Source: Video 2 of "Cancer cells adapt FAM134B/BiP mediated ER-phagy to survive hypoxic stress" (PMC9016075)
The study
The authors expose cultured MCF-7 human breast cancer cells to low oxygen (1% O2), or to cobalt chloride (CoCl2), a chemical that mimics hypoxia. They examine stress in the endoplasmic reticulum, autophagy and cell growth.

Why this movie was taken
Videos 1 and 2 are cited together as a comparison of untreated (normoxic) MCF-7 cells and cells treated with 500 µM CoCl2. The caption does not say which is which; from the order in the text, Video 2 is probably the CoCl2-treated culture, but this is unsure. Cells were seeded in an ibidi 8-well slide, treated a day later, and imaged on a CellVoyager CV1000 system every 20 min over 24 h; the 72 frames fit this. It is a single greyscale panel that looks like transmitted light, with no visible fluorescent marker. No clock or scale bar is visible in the first and last frames, and the pixel size is not given.

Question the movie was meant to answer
How do cell number and cell behaviour in this culture change, if at all, over about a day?

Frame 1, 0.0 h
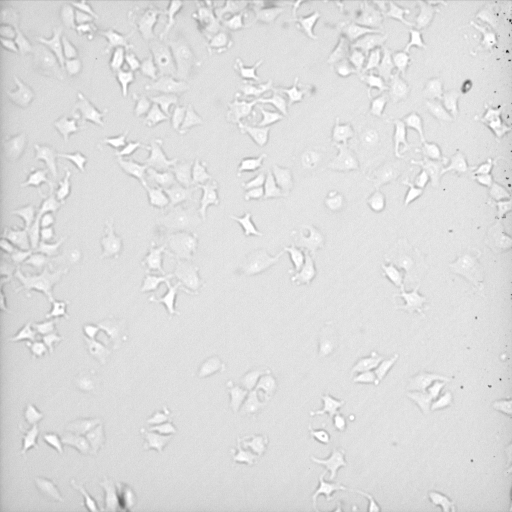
These are MCF-7 cells, a luminal breast cancer line that keeps much of its epithelial character. The cells grip the substrate through integrin adhesions, hold neighbours through E-cadherin junctions, and normally enlarge their islands by spreading and dividing, typically doubling in a little over a day. Cobalt, if this is the treated well, would inhibit the iron-dependent prolyl hydroxylases that mark HIF-1α for destruction, so the cell would switch on hypoxia genes even with oxygen present. At 500 µM it can also provoke oxidative and endoplasmic reticulum stress, which can slow protein synthesis, induce autophagy and halt growth or kill. The movie asks which outcome wins: expansion, arrest or loss.

At the start the culture is subconfluent and attached. Most cells sit in islands of a few to a dozen, with wide bare substrate between them, so space should not limit growth. Many are compact and angular with short pointed processes, suggesting tension between discrete adhesions and incomplete spreading a day after seeding; others lie thin and flat, some with the nucleus discernible. A few are rounded, which could mean mitosis, weak attachment or early death. There is no widespread detachment or blebbing, and one frame cannot reveal whether cobalt is present.

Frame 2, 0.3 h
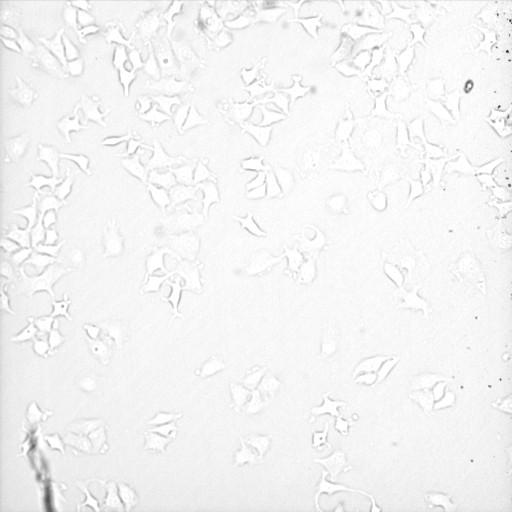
The cells are remodelling their edges while holding their ground: islands stay in place and I can identify no clear division or detachment. Small rounded knobs stand out at many margins. The lone spread cell beside the lower islands had one at one end and now has one at the opposite end, and a compact cell at the lower left has gained a cluster. Within a trio of neighbours, an open gap has largely closed as the cell edges reshaped around it.

Turnover within 20 minutes fits actin-driven ruffling, or blebs pushed out by cortical tension; at this resolution I cannot separate them, and the brighter, sharper image may exaggerate the knobs. Neither is specific to cobalt: ruffling is ordinary in spreading epithelial cells, and a HIF-driven change in cell number would need hours. The dark strand over the lower-left cells is probably drifting debris, so their state is partly hidden.

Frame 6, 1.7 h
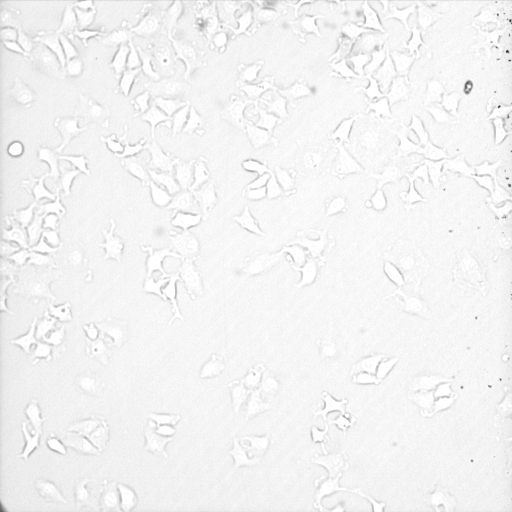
One flat, solitary cell near the left margin of the culture has pulled in its edges and become a smooth, bright sphere. It was still thinly spread early in the interval, was a compact oval by 1.4 h, and is now round, so it retracted within roughly 40 minutes. That speed and the smooth outline suggest mitotic rounding, in which Cdk1 activity dismantles most focal adhesions while cortical actomyosin tension and osmotic pressure raise the cell into a ball. I see no metaphase plate or cleavage furrow, so detachment or early death remains possible; two daughters would settle it.

Elsewhere the islands hold their places and cell number is not clearly changed. Edge knobs keep appearing and vanishing without progressing to general blebbing, which favours ordinary protrusive turnover over spreading death. The strand was indeed debris: it has left, exposing an attached, forked cell whose arms reach toward its neighbour. None of this yet reveals a cobalt effect.

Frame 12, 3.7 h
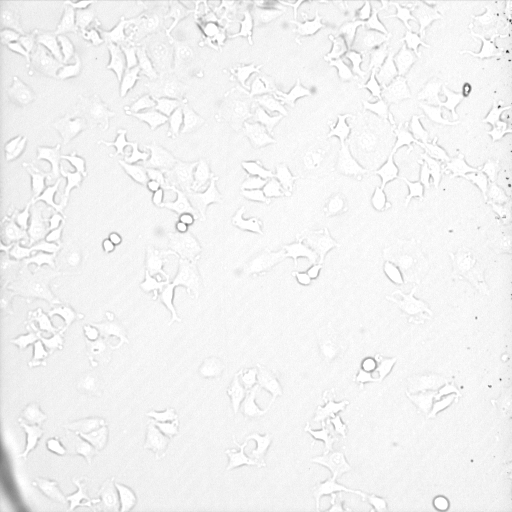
The culture is proliferating: the solitary sphere by the left margin was mitotic, since it split by 2.7 h and its two daughters are now flattening side by side. At least five other cells rounded and became paired daughters over these two hours. The isolated spiky cell was still spread at 2.7 h, a sphere by 3.0 h and a doublet by 3.7 h, so it went from retraction to cleavage within about an hour. Three more cells are round now and probably in mitosis, though they have yet to divide.

The daughters' quick respreading implies that they rebuild adhesions as Cdk1 activity falls and cortical tension relaxes. These cells can therefore still assemble spindles, complete furrowing and reattach, and I see no clear loss of cells. That argues against immediate toxicity, but does not rule out cobalt: cells already in G2 could finish dividing while a slower HIF or stress response blocks later entry. Whether divisions continue over the coming hours is the better test.

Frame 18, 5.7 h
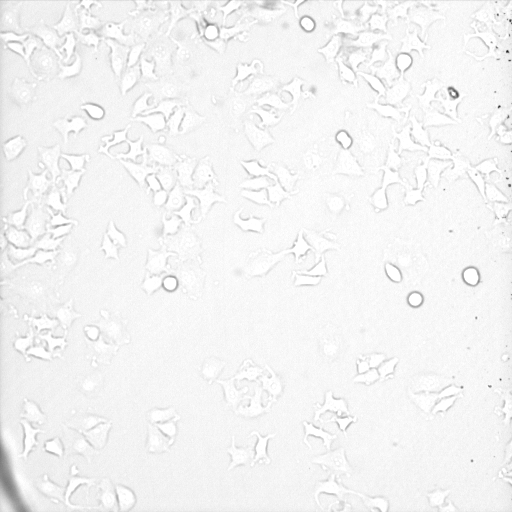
The culture keeps feeding cells into mitosis. Two of the three round cells left pending have divided: the one beside a small island was a doublet by 4.1 h and has respread into a four-cell group, and the solitary one near the lower edge split by about 4.4 h. The third, by the upper debris, is round now without a clear division, so its fate is open.

At least seven other cells have since rounded. The one at the tip of the lower central-left island still had a long tail at 5.4 h and is now a sphere, fitting quick adhesion loss and cortical contraction. Another, round by 5.1 h, is now pinched at its waist, probably by the actomyosin ring of cytokinesis.

Continued entry weakens an early G2 block. It does not test a G1/S arrest, because cells rounding now were probably already in late S or G2 at the start. I see no clear death.

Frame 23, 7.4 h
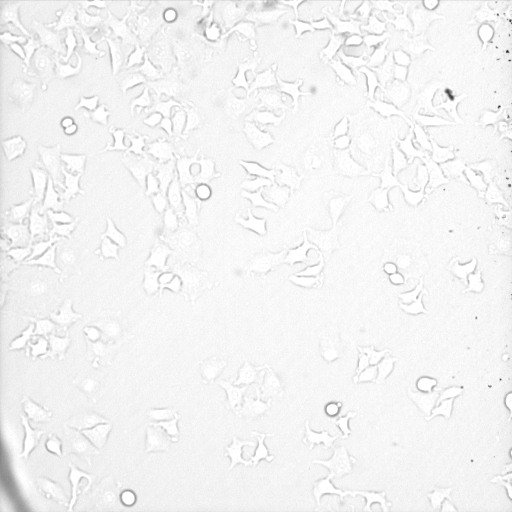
The culture is still carrying cells right through mitosis. Of the nine round or rounding cells at 5.7 h, eight have now become daughter pairs, including the pinched one, whose daughters have separated and respread. At least three more cells rounded and divided within this interval. One is the spread neighbour of a dividing cell in the upper left: it was a sphere by 7.1 h and a doublet by 7.4 h. Most daughters flatten within 20 to 40 minutes, so spindle function, furrowing and reattachment all remain intact.

At least six other cells are round now and probably mitotic. The one at the lower left edge has stayed round since 6.1 h, still compatible with a normal mitosis. The cell by the upper debris has not resolved since 3.7 h; delayed mitosis, poor attachment or early death are all possible.

Earlier time-lapse work put G2 at about 8 h in MCF-7 [PMC2747574], so cells rounding now were probably around the S/G2 boundary at the start. Their divisions show that G2 is being completed, but say little yet about replication and nothing about entry into S. I see no clear death.

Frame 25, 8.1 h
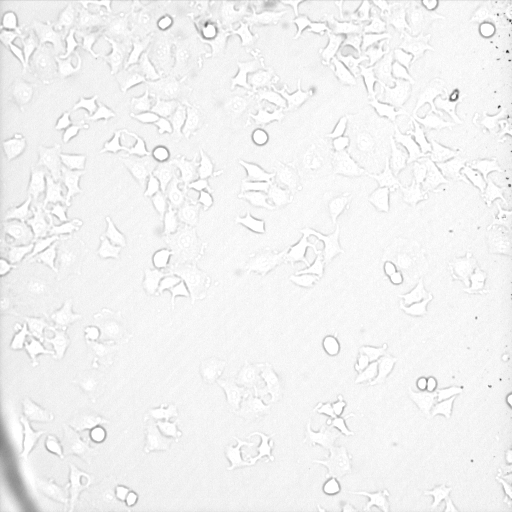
The culture is still completing divisions and sending new cells into mitosis. Four cells that were round or rounding at 7.4 h are now daughter pairs, and a fifth, near the top of the culture, is lengthening with a slight waist, probably entering cytokinesis. The cell at the lower left edge, round since about 6.1 h, pinched by 7.8 h and is now a doublet. It took longer than the roughly one-hour divisions seen earlier, perhaps because chromosome alignment kept the spindle checkpoint active, but it passed.

About eight more cells have rounded, including one of the angular neighbours at lower left, spread at 7.4 h and a sphere by 7.8 h. Their fates are open, but entry has not fallen off. Most daughters respread quickly; one pair right of centre stays rounded and joined after at least 40 minutes, so its readhesion is slow. The cell by the upper debris remains unresolved. I see no clear death, and a later G1/S block is still untested.

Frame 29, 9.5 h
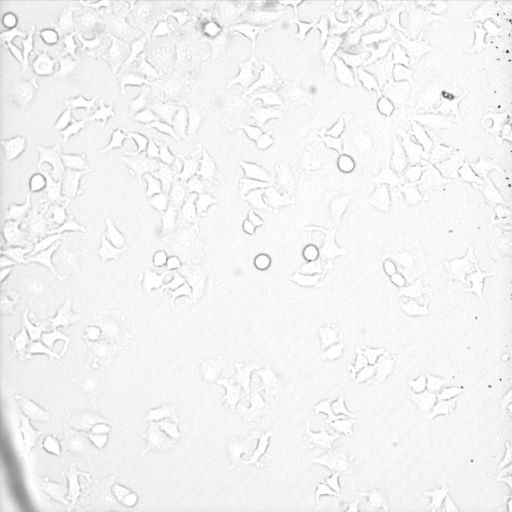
The culture is still proliferating at an undiminished pace: at least seven of the round cells at 8.1 h have become daughter pairs. Most of these daughters have respread beside each other, so division enlarges islands and founds new pairs on bare substrate. One angular cell below the central island ran the whole course here, spread at 8.1 h, a sphere by 8.5 h, a doublet by 9.1 h and respreading by 9.5 h, so spindle assembly, cytokinesis and readhesion remain prompt.

At least six more cells have rounded and probably entered mitosis. A long, thin cell at the end of the central-right island was still spread at 9.1 h and is now a sphere, having lost its adhesions within about 20 minutes. If G2 and S last about 8 h each, as measured in MCF-7 [PMC2747574], such cells were finishing S phase at the start, so late replication appears to be completed; a G1/S block remains untested.

The slow pair right of centre is still joined and only partly flattened, and the cell by the upper debris remains unresolved. I see no clear death.

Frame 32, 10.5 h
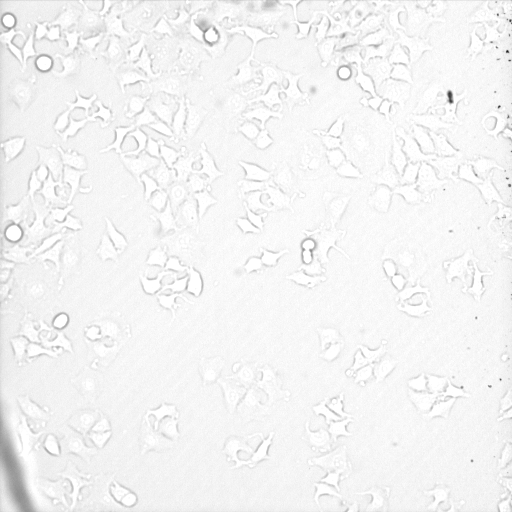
The culture is still dividing, because five of the cells round at 9.5 h have become daughter pairs. The lone sphere right of the central island was still single at 9.8 h, a doublet by 10.1 h and two spreading cells by 10.5 h, so furrowing and readhesion took well under an hour. The sphere at the end of the small chain followed the same course, and its daughters stay in line with their neighbours, lengthening the chain. A sixth cell, below centre, is now pinched into unequal lobes, possibly three; uneven cytokinesis, blebbing or a multipolar division could each give this shape.

Only about four cells newly rounded, slightly fewer than in recent intervals, but such small counts do not show arrest. If mitotic, they probably started the movie in S phase.

The slow pair right of centre remains joined after more than two hours, perhaps from late abscission or weak adhesion. The cell by the upper debris is still unresolved. I see no clear death.

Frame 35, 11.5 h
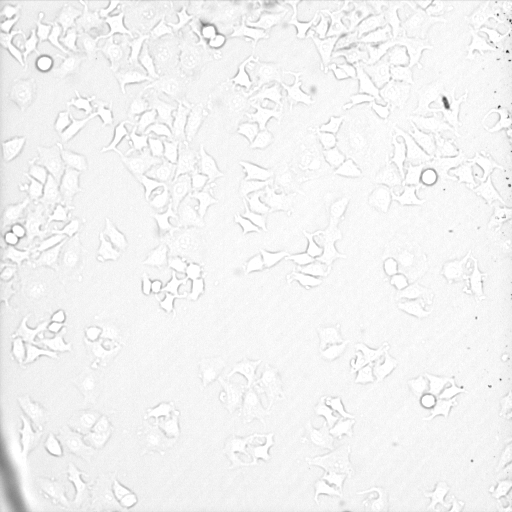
The culture is still cycling: six cells have divided, four of them from the spheres present at 10.5 h and two from opposite edges of the central island. The island's left-hand cell was spread at 10.5 h, rounded by 10.8 h and a pair by 11.5 h, so adhesion release, chromosome segregation and furrowing together took about an hour. The sphere in the upper left corner was far slower: it had been round since about 8.1 h and split only by 11.2 h, probably after a spindle-checkpoint delay, so long rounding need not mean death.

The unevenly lobed cell below centre resolved into two attached daughters, which favours blebby or uneven cytokinesis over multipolar division. One daughter now touches the pair beside it, joining two groups, perhaps through new E-cadherin contacts.

By the upper debris, an angular cell drew up beside the round one at 11.2 h, so the two lobes there now are probably two cells rather than a late division. The slow pair right of centre remains compact, but so was the spindle-shaped mother before it rounded, so these cells may simply spread poorly.

Four cells newly rounded, two of which have already divided. On MCF-7 phase lengths [PMC2747574], cells entering mitosis now began in S phase, so a G1/S block is still untested. I see no clear death.

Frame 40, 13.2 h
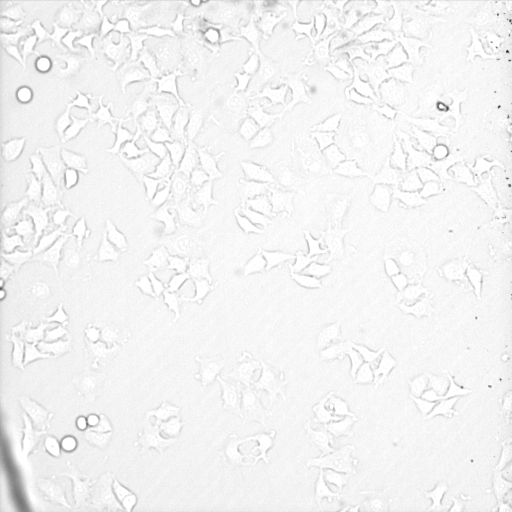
The culture is still dividing, and entry into mitosis has picked up rather than faded. About seven cells became daughter pairs, including both spheres in the right-hand islands, whose daughters have respread. A lower-left cell began retracting by 11.8 h, was a sphere by 12.2 h and is now a doublet; its flat neighbour rounded only within the last 20 to 40 minutes. About five other cells have also newly rounded and remain undivided, including the broad, solitary cell at upper left.

In time-lapsed MCF-7, S and G2 together last about 16 h [PMC2747574]; other cultures may be shorter. On that figure, cells entering mitosis now were in S phase at the start. Their arrival shows that replication is still being completed, but a G1/S block could remain hidden for some hours yet.

By the upper debris, a contracted neighbour became a sphere and then a small pair by 12.2 h, while the original round cell stayed single. Another upper-left sphere has now been round for about 3.4 h, probably delayed in mitosis or poorly attached. I see no clear death.

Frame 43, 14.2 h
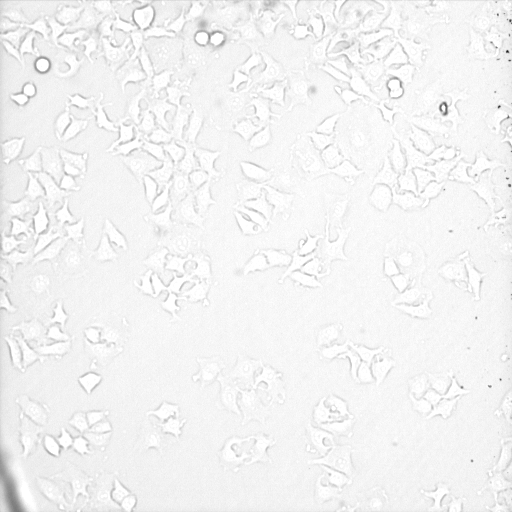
The culture is still completing cell cycles: about five round cells became daughter pairs, and a sixth, in the upper right island, rounded by 13.5 h and is now pinched by a probable cytokinetic furrow. The lower-left sphere flagged earlier was mitotic, being a doublet by 13.9 h and two spiky, respread daughters by 14.2 h. Their new adhesions now nearly bridge a neighbour and the adjacent group.

One upper-left sphere also divided, but the other has now been round for about 4.4 h, which suits a long spindle-checkpoint delay or poor attachment. By the upper debris, an angular cell lay against the persistent sphere at 13.9 h and has itself rounded, so the two equal spheres are most likely two neighbours. The persistent one still shows no division.

Two more cells are contracting and may be entering mitosis. The flat, solitary lower-left cell became a compact diamond within 20 minutes, probably through rapid edge retraction. On MCF-7 phase lengths, cells entering mitosis now were in early S phase at the start, so the G1/S test is close but not yet reached. I see no clear death.

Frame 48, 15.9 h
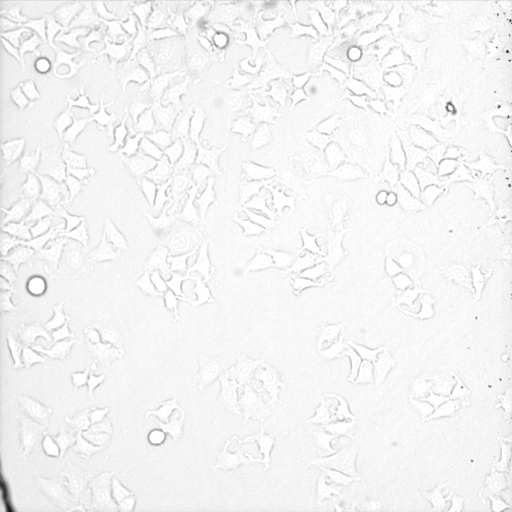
The culture is still cycling. The contracted lower-left cell was mitotic: a sphere by 14.5 h, a doublet by 15.2 h and two spiky daughters by 15.9 h. A left-island cell rounded by 14.5 h and was furrowed by 14.9 h; a sphere at the edge of the right island split by 15.9 h, and an upper-central one apparently did too, its probable daughters already respreading.

Three cells have newly rounded without dividing. One, a very broad, flat cell on the left, was still spread at 14.9 h and a sphere by 15.5 h. It is larger than the other spheres, possibly because of greater cell mass or polyploidy. With S plus G2 at about 16 h, cells rounding now were near the G1/S boundary at the start; with shorter phases they were in G1. Their entry is the first weak evidence against an immediate G1/S block.

By the upper debris, the newly rounded neighbour furrowed by 14.9 h and its two daughters were flattening by 15.2 h, while the persistent sphere beside them did not change. The upper-left sphere, undivided for about 6 h, now looks more like prolonged arrest or detachment than brief checkpoint delay. I see no clear death.

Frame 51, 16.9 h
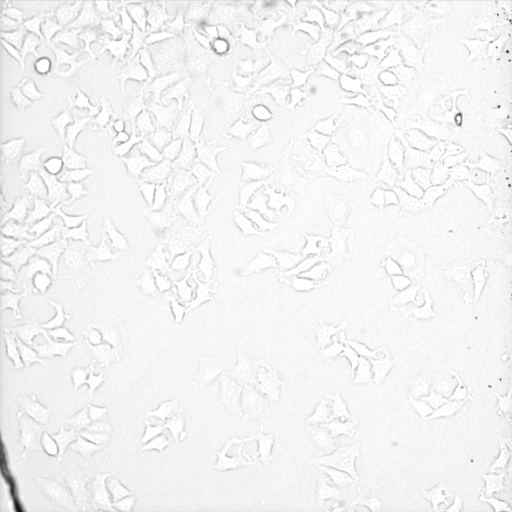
The culture is still completing cell cycles, with no sign that mitosis is failing. Three of the spheres present at 15.9 h divided: the one in the upper right group was a doublet by 16.2 h, and the lower sphere went from undivided at 16.2 h to two respreading daughters by 16.6 h, so furrowing and readhesion were fast. The unusually large left-hand cell also split, so its size did not prevent cytokinesis. One product flattened while the other was still round, possibly through uneven readhesion or unequal division; ploidy remains unknown.

A cell at the edge of the central-left island rounded by 16.2 h and was a doublet by 16.9 h. Two others are newly contracted and probably entering mitosis. With S plus G2 at about 16 h, these cells crossed G1/S around or shortly after the start, so their entry weakens the case for an immediate block.

The long-arrested upper-left sphere and the round cell by the upper debris remain unresolved. I see no clear death.

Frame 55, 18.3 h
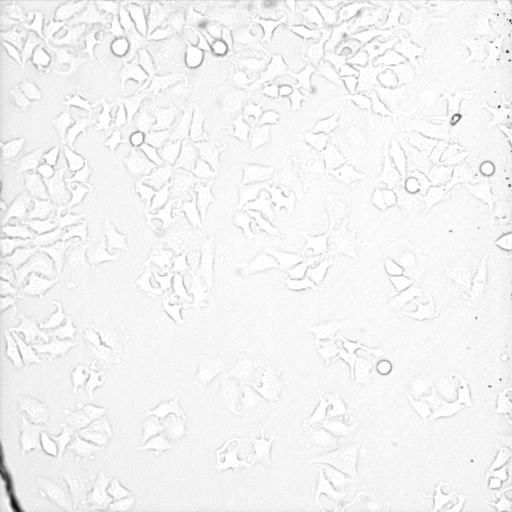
The culture is still cycling, and mitotic entry has picked up again. About five cells divided: the contracted cells in the left and upper-central islands were doublets by 17.6 h and have respread, and one at the lower right edge went from compact to doublet to flattening daughters in about 40 minutes. The large left-hand cell's remaining round product has also flattened. Six cells are newly round and probably mitotic, including one at the tip of a small lower-right island, contracted at 17.6 h and a sphere by 17.9 h. With S plus G2 at about 16 h, they crossed G1/S some two hours into the movie, which argues against a block from the outset.

The long-arrested upper-left sphere turned knobbly at 17.6 h, after about 7.5 h of rounding, and had reattached as one angular body by 17.9 h, so the cell was viable. I see no second cell, so it may have left mitosis without dividing (slippage), or it may have detached for other reasons and simply regained adhesion.

The round cell by the upper debris is unresolved. I see no clear death.

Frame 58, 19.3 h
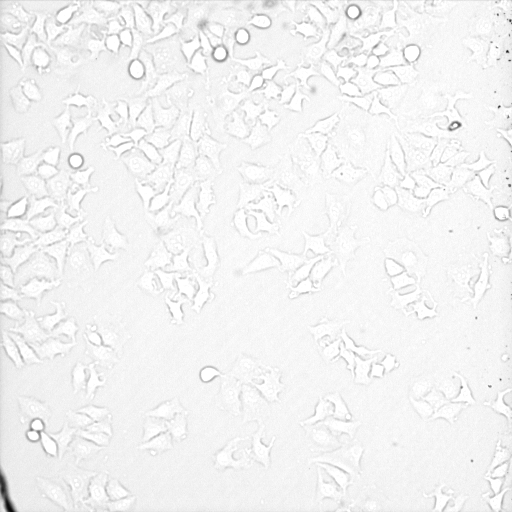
The culture is still cycling at a high rate: at least six of the spheres from 18.3 h and other rounding cells have divided. The sphere at the tip of the lower-right island was a doublet by 18.6 h, and its daughters were flattening into the island by 18.9 h. A flat lower-left cell ran the whole course here, contracted by 18.6 h, oval by 18.9 h and two joined spheres now, so adhesion release through furrowing took an hour or less. Its compact, spindle-shaped neighbour did not divide.

About seven more cells have newly rounded. One, beside the lower central island, was flat at 18.9 h and is now a teardrop, its tail still pointing at its neighbours. Cortical contraction has probably outpaced release of its last adhesion or cell contact.

With S plus G2 at about 16 h, these cells crossed G1/S about three hours in, so any G1/S block is later, partial or absent. The cell by the upper debris remains round. I see no clear death.

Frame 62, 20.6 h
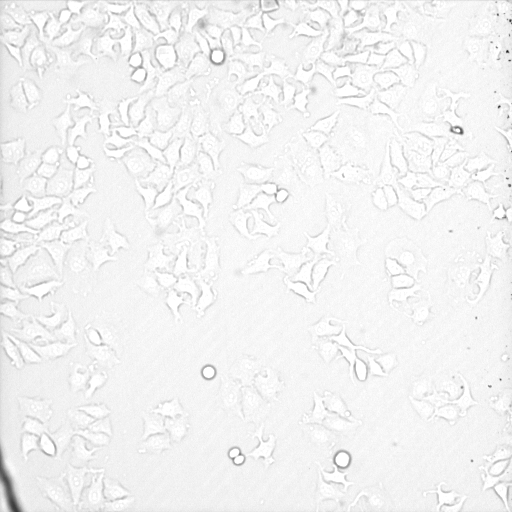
The culture is clearing its recent wave of mitoses: at least eight of the round cells from 19.3 h are now daughter pairs. The sphere in the upper right group was a doublet by 19.9 h and flattening by 20.3 h, while the lower-left daughters went from touching spheres to broad, flat cells in about an hour, rebuilding adhesions as cortical tension fell.

Entry continues. A lower-central cell was still spread with its neighbour at 19.6 h, a sphere by 19.9 h and a doublet by 20.6 h. A flat cell to its right became a large sphere between 19.9 and 20.3 h, and at least two others are contracting. Fewer cells are round than before, but the wave's completion explains that without invoking arrest.

The teardrop cell released its tail by 19.6 h and has stayed round for an hour, within the range of a normal mitosis. The sphere by the upper debris is still unresolved. I see no clear death, so growth persists into the movie's last hours.

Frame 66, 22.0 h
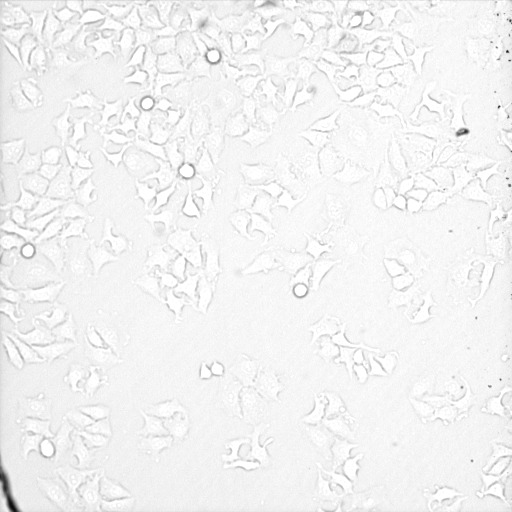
The culture is still dividing at 22 h. The former teardrop cell proved mitotic: it was a doublet by 21.0 h and its daughters are now angular, attached neighbours. The large lower-central sphere divided by 21.0 h and respread into its group just as fast, and a spindle-shaped cell at the edge of the lower chain was a sphere at 21.0 h and split by 21.6 h. The lower-central pair already separated at 20.6 h has flattened and joined its neighbour.

Five cells are newly round and probably mitotic. Two in the central-left islands and one at the left edge contracted by 21.3 h and were spheres by 21.6 h; a compact lower-left cell swelled into an oval more slowly. With S plus G2 at about 16 h in MCF-7 [PMC2747574], cells rounding now crossed G1/S about six hours in, so a lasting block in the first hours looks unlikely, whichever well this is.

The sphere by the upper debris remains round and undivided, so weak adhesion or arrest is more likely than ordinary mitosis. I see no clear death.

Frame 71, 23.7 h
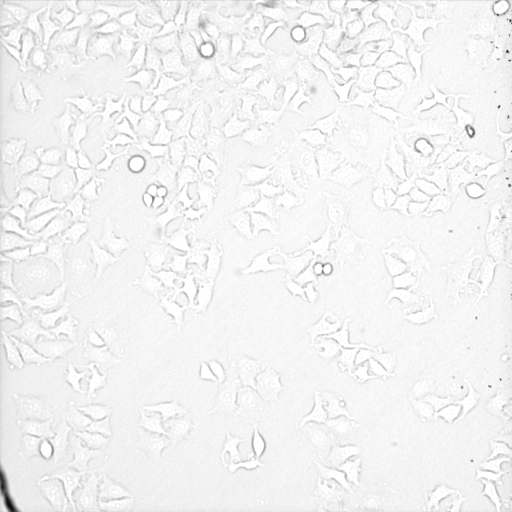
The culture is still dividing as the movie nears its end. Four of the six round or oval cells at 22.0 h probably divided: three formed clear doublets by 22.3 h, while the upper-left sphere flattened without its split being caught. Other cells ran the whole course within this interval. One below the central-left sphere was round by 22.3 h and a doublet by 22.6 h; another, near the right-hand islands, was round by 22.3 h and split by 23.0 h; and beside the lower-central pair a neighbour contracted by 23.0 h, was a sphere by 23.3 h and is now a doublet. An unusually large cell in the island below also rounded and has probably left two flattening daughters.

Two left-central neighbours rounded together by 23.0 h and now form four lobes. They can be followed back to the pair born in the division at 3.7 h, so they are probably sisters that both completed a cycle of about 20 h, including G1 and entry into S, inside the movie. That is the most direct evidence here against a complete G1/S block.

At least four other cells are round or contracting. The lower-left oval has pointed ends again and is undivided, which weakens a mitotic reading; the sphere by the upper debris remains arrested or poorly attached. I see no clear death. Repeated division excludes a general arrest, but slower cycling, and which well this is, remain open.

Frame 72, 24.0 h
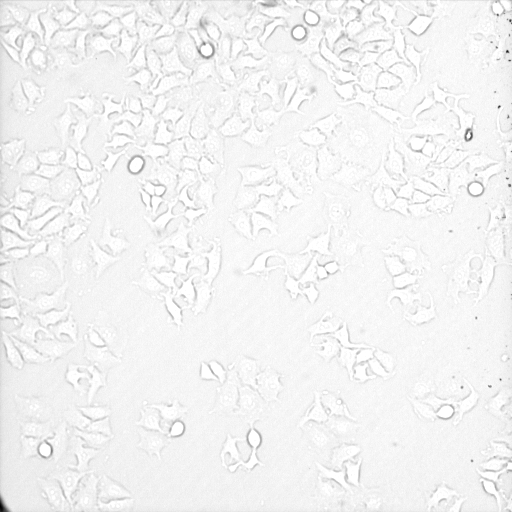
The culture is still leaving and entering mitosis in the final 20 minutes. The four lobes in the left-central group have flattened into what look like four angular, attached cells, which strengthens the reading of two near-synchronous divisions over blebbing. The lower-central doublet has respread into its group, and the sphere in the right-hand island has been replaced by a probable flattening pair, as adhesions re-form after mitosis.

Entry continues too: a flat cell in a small lower-left island became a sphere within this one interval, one in the lower-right group rounded, and the contracting cell at the right island's edge is now spherical. Cortical tension has probably risen as their adhesions were released. The lower-left oval is a little rounder, but it has been contracting for nearly three hours without becoming a full sphere or dividing, so mitosis is possible and not shown.

The sphere by the upper debris is still round after some 20 h, although neighbours divided and respread beside it, so poor attachment or a lasting arrest is likely. I see no clear death, so the culture ends still proliferating; the treatment remains unproven.

